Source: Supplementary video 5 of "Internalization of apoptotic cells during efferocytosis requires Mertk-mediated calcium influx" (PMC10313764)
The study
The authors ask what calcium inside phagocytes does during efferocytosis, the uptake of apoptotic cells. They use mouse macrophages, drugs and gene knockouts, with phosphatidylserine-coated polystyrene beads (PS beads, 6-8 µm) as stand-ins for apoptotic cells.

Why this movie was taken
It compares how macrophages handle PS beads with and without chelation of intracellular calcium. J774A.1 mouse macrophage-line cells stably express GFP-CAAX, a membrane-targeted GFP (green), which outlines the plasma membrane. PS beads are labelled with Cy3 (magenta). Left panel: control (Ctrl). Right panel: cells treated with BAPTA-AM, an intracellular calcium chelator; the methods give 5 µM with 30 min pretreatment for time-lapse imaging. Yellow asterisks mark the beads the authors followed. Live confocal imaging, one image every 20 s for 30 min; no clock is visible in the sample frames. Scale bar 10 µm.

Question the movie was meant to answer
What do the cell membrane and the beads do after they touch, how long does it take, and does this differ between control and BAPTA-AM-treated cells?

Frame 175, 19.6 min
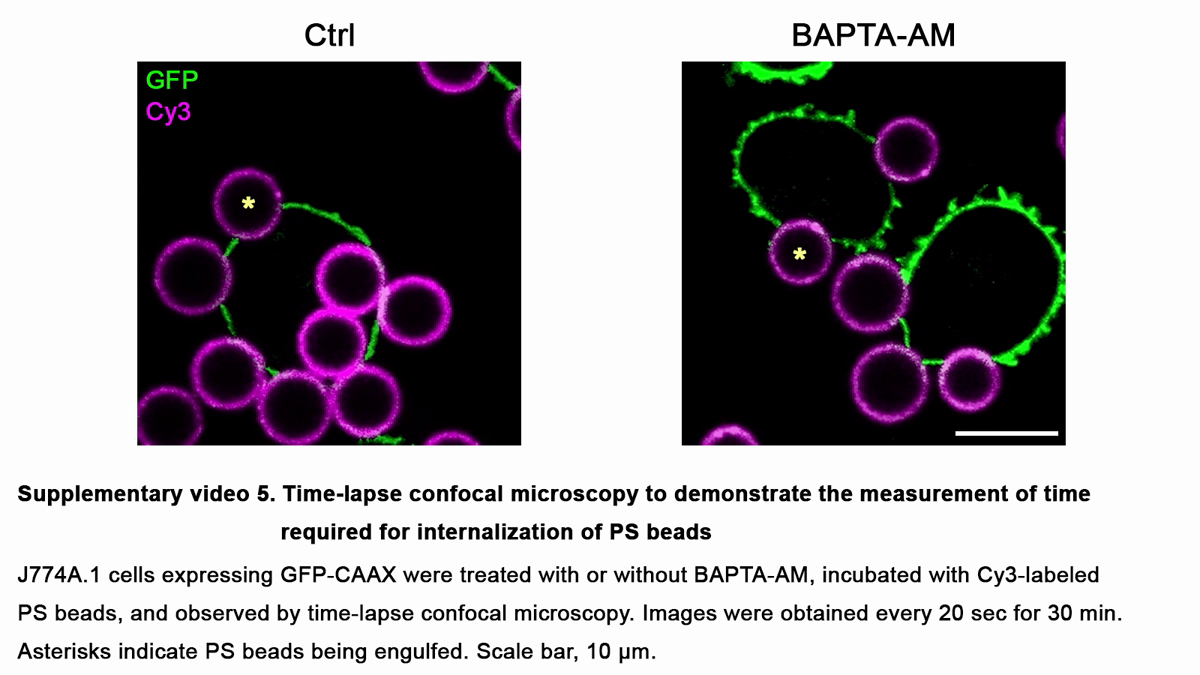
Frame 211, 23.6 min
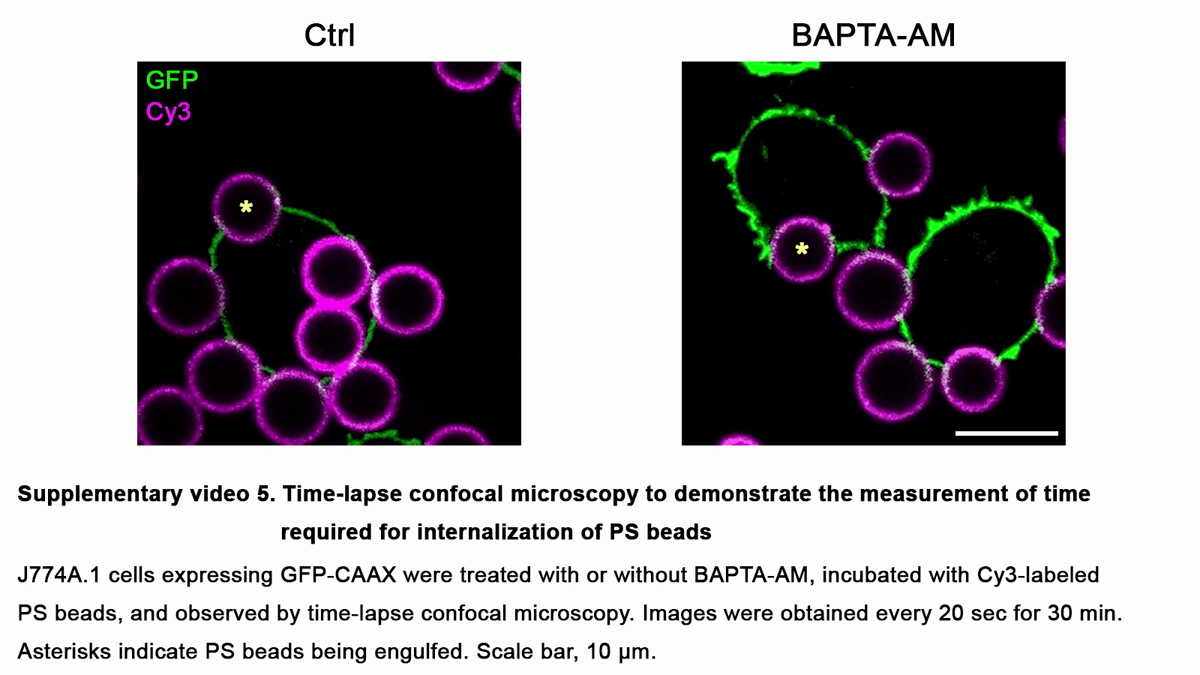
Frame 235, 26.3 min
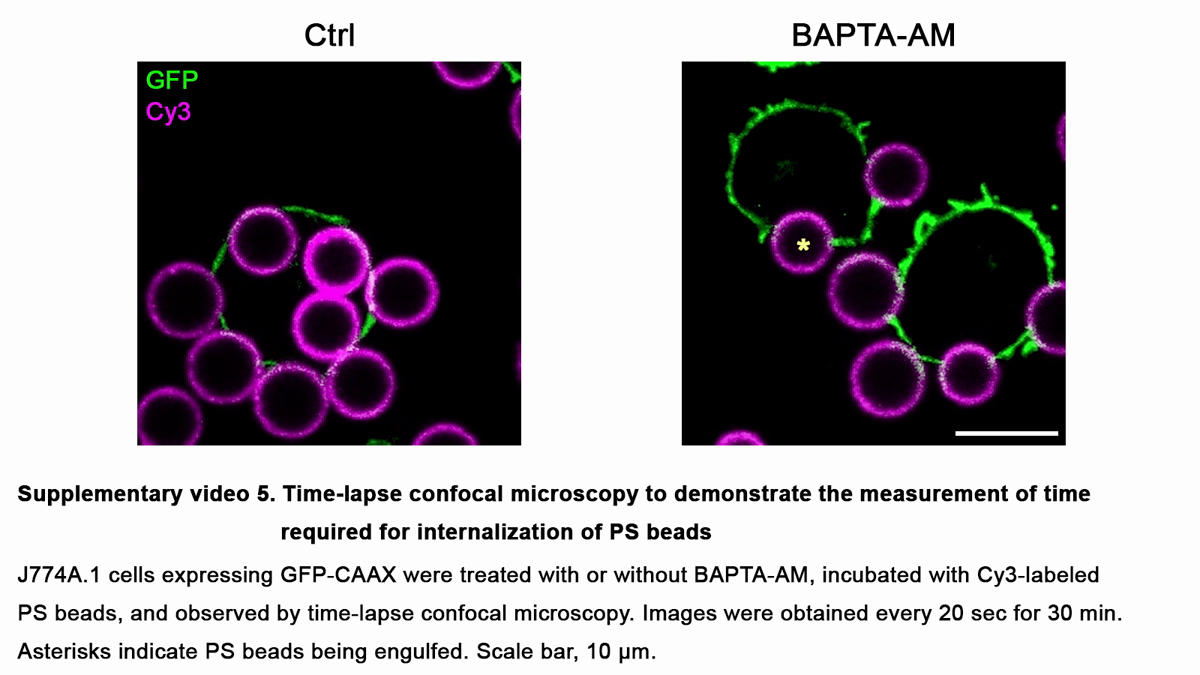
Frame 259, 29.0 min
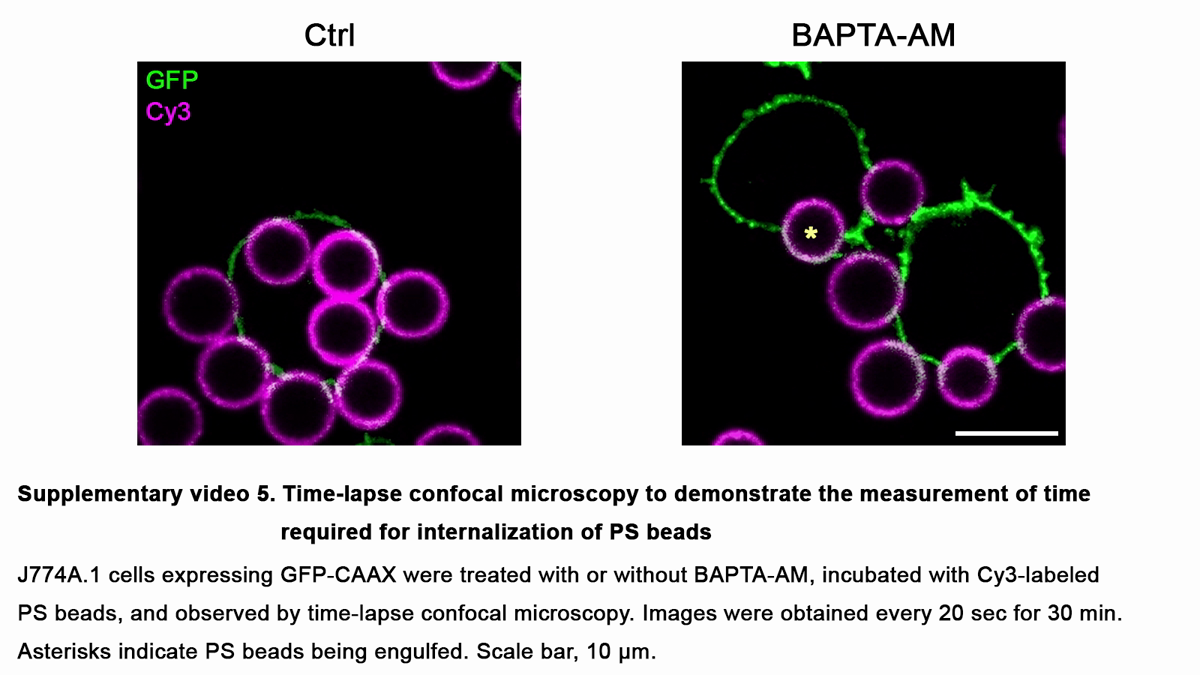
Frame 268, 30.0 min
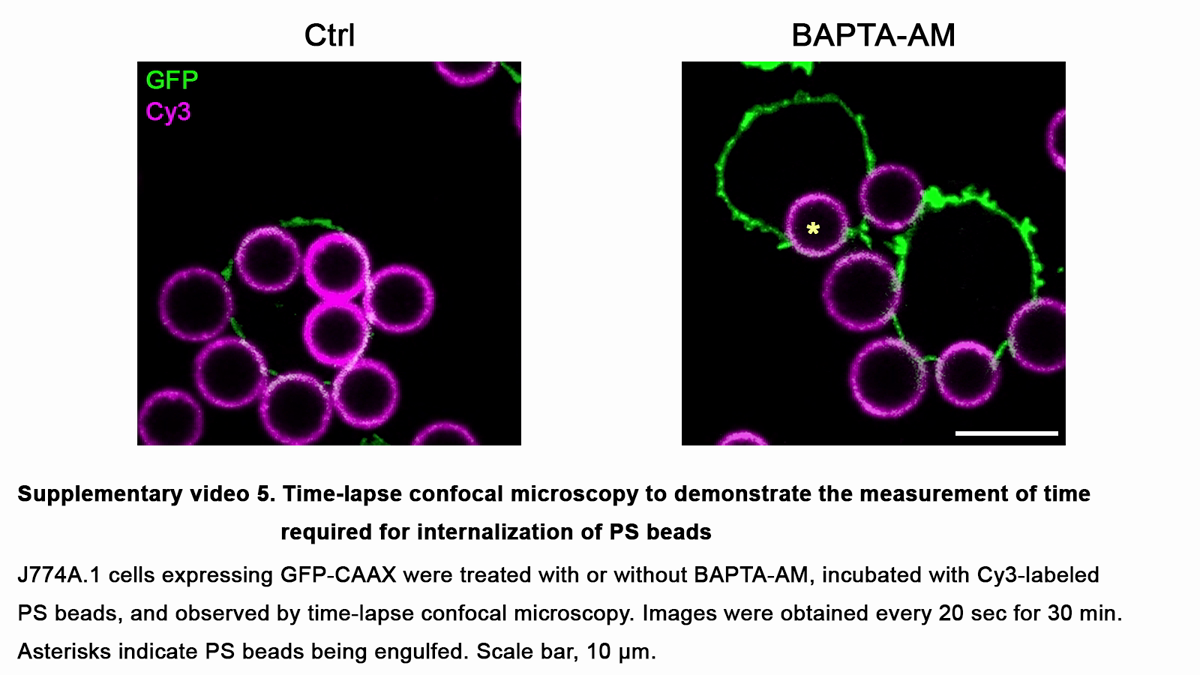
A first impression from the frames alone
Final membrane spread takes similar time with and without chelation; most of the delay comes before the cup. Seen: GFP-CAAX covers the control shoulder bead's outer face in under about a minute, after more than 20 min of binding. On the treated bead it covers the outer face in about a minute (28.1-29.0 min), after about 28 min of binding. Inference: chelation, if it acts here, may slow the decision to start a cup more than the actin-driven spread itself. A single bead-to-sealed time hides this distinction. It rests on one bead per condition, and sealing of the treated bead is not shown.

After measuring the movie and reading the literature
Slow-to-start bead uptake ends in quick wrap
One bead on an untreated immune cell and one on a calcium-starved cell both sat partly held for over 20 minutes and were then wrapped within about a minute, but since the untreated bead waited almost as long, this pair does not show that calcium acts before the cup.

A macrophage swallowing a bead must bind it, raise a cup, run membrane around it and close. The first reader proposed that with intracellular calcium chelated the last spread is as fast as normal and that most of the delay comes before the cup. The decisive tests, many beads in 3D with a sealing marker, cannot be run on this movie: one bead per condition was measured.

The fast spread is real in 2 of 2 beads. On the control bead membrane went from 25% to 97% of the outward face in 40 s (frames 212-218); on the treated bead from 23% to 98% in 60 s (frames 251-260). Images are 20 s apart, so the two are not distinguishable but not proven equal. Cy3 intensity and bead size hardly changed, so bleed-through and focus do not explain it. Coverage of the treated bead then dipped to 73%, lips stood out again, and the movie ended; sealing is unseen.

The second half does not hold as stated. First, the untreated bead waited too: attached from the first frame, it was not wrapped until about 24 min, whereas 3 other beads on the same cell were wrapped within minutes of touching. A wait that varies this much in one control cell cannot be put down to chelation from one treated bead. Second, the treated bead had lips before 28 min. Its contact angle rose to about 172 degrees around 20-22 min and stayed near 160; the control bead showed no such plateau.

Against my own reading: about 20 of the treated bead's 28 min did precede that plateau; the angle measure is noisy; the control bead also made one failed advance (frame 194); and in Supplementary video 2 a second treated cell closes quickly over its bead, but from short, changing lips rather than a half-wrapped cup.

The paper times uptake from cup formation to pull-in, so its published difference, about 3 against 8 min, lies after the start of the cup by definition. Fig. 1H seems to show this treated bead with open lips at 6-8 min (by eye). The authors say they could not separate extension from closure and that extension seemed slower.

The nearest paper already makes this split for Fc-receptor uptake: ligand spacing changed time to initiation, completion time did not differ, and some cups stalled. What is left is whether calcium governs release from a partial-wrap stall. Seen in one treated bead; cause untested.

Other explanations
1. First reader's version: chelation delays cup start and spares the spread. For: about 20 min of flat contact and then, after the plateau, a quick spread. Against: the 1 measured control bead waited about 23.5 min from the first frame, versus about 28 min for the treated bead, while 3 other control beads were wrapped within minutes of touching; the treated bead had lips by about 20-22 min. About 20%.
2. Authors' version: extension and closure both slowed. For: Fig. 1I, and slower extension conceded; the plateau itself counts as slow extension on their clock. Against, in part: the last half-turn was not visibly slow in 1 of 1 treated bead. About 25% as a uniform slowing.
3. Optical-plane or sampling effect: the cup advanced out of plane and entered the section suddenly. For: single plane; the control bead changes apparent size early; the dip after coverage. Against: fitted radius about 29-32 px during the event and visible lips. About 10%.
4. Cy3 bleed-through as false coverage: treated rings carry weak green, but the outer-arc rise is 22 SD above baseline with Cy3 87 versus 81-88 just before. Excluded for the peak; it could blur smaller values.

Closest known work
PMC8175083 (opened), the nearest: Fc-receptor DNA-origami beads. Splits uptake into binding, initiation and completion; looser ligand spacing lengthened contact-to-initiation by about 300 s with initiation-to-completion unchanged, and failed cups stalled part-way or retracted. Same: phase split, variable lag, unchanged completion, stalls. Differs: Fc receptor, ligand spacing, no calcium manipulation. Left as new: only whether calcium chelation in PS-dependent uptake acts on a partial-wrap stall.
PMC10313764 (source, opened): same cells and drug; one lumped time.
PMC5380344 (opened): RhoA rises at the cup just before closure in PS-dependent uptake, proposed to delay engulfment; ROCK block cut attachment-to-ingestion time by about 40%. Differs: no calcium chelation, no phase split of membrane spread.
PMC2991294 (not opened, abstract only): zipper model of cup shape variability; a lead only.

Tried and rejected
Whole-file array as int64 ran out of memory; rerun cropped. Bleed-through and bead-radius change were checked as causes of sudden coverage and rejected. Cup angle after coverage is not reliable because the edge detector jumps to other lips. Asterisk duration was rejected as a clock: the shoulder bead is marked at frames 122-232 (about 12 min) though its lips move only from about frame 200, and the treated bead is marked from frame 1. Timing video 2 in minutes was dropped because of repeated frames. Reading video 2 as a second half-wrap stall was dropped on rechecking: its lips are short and changing.

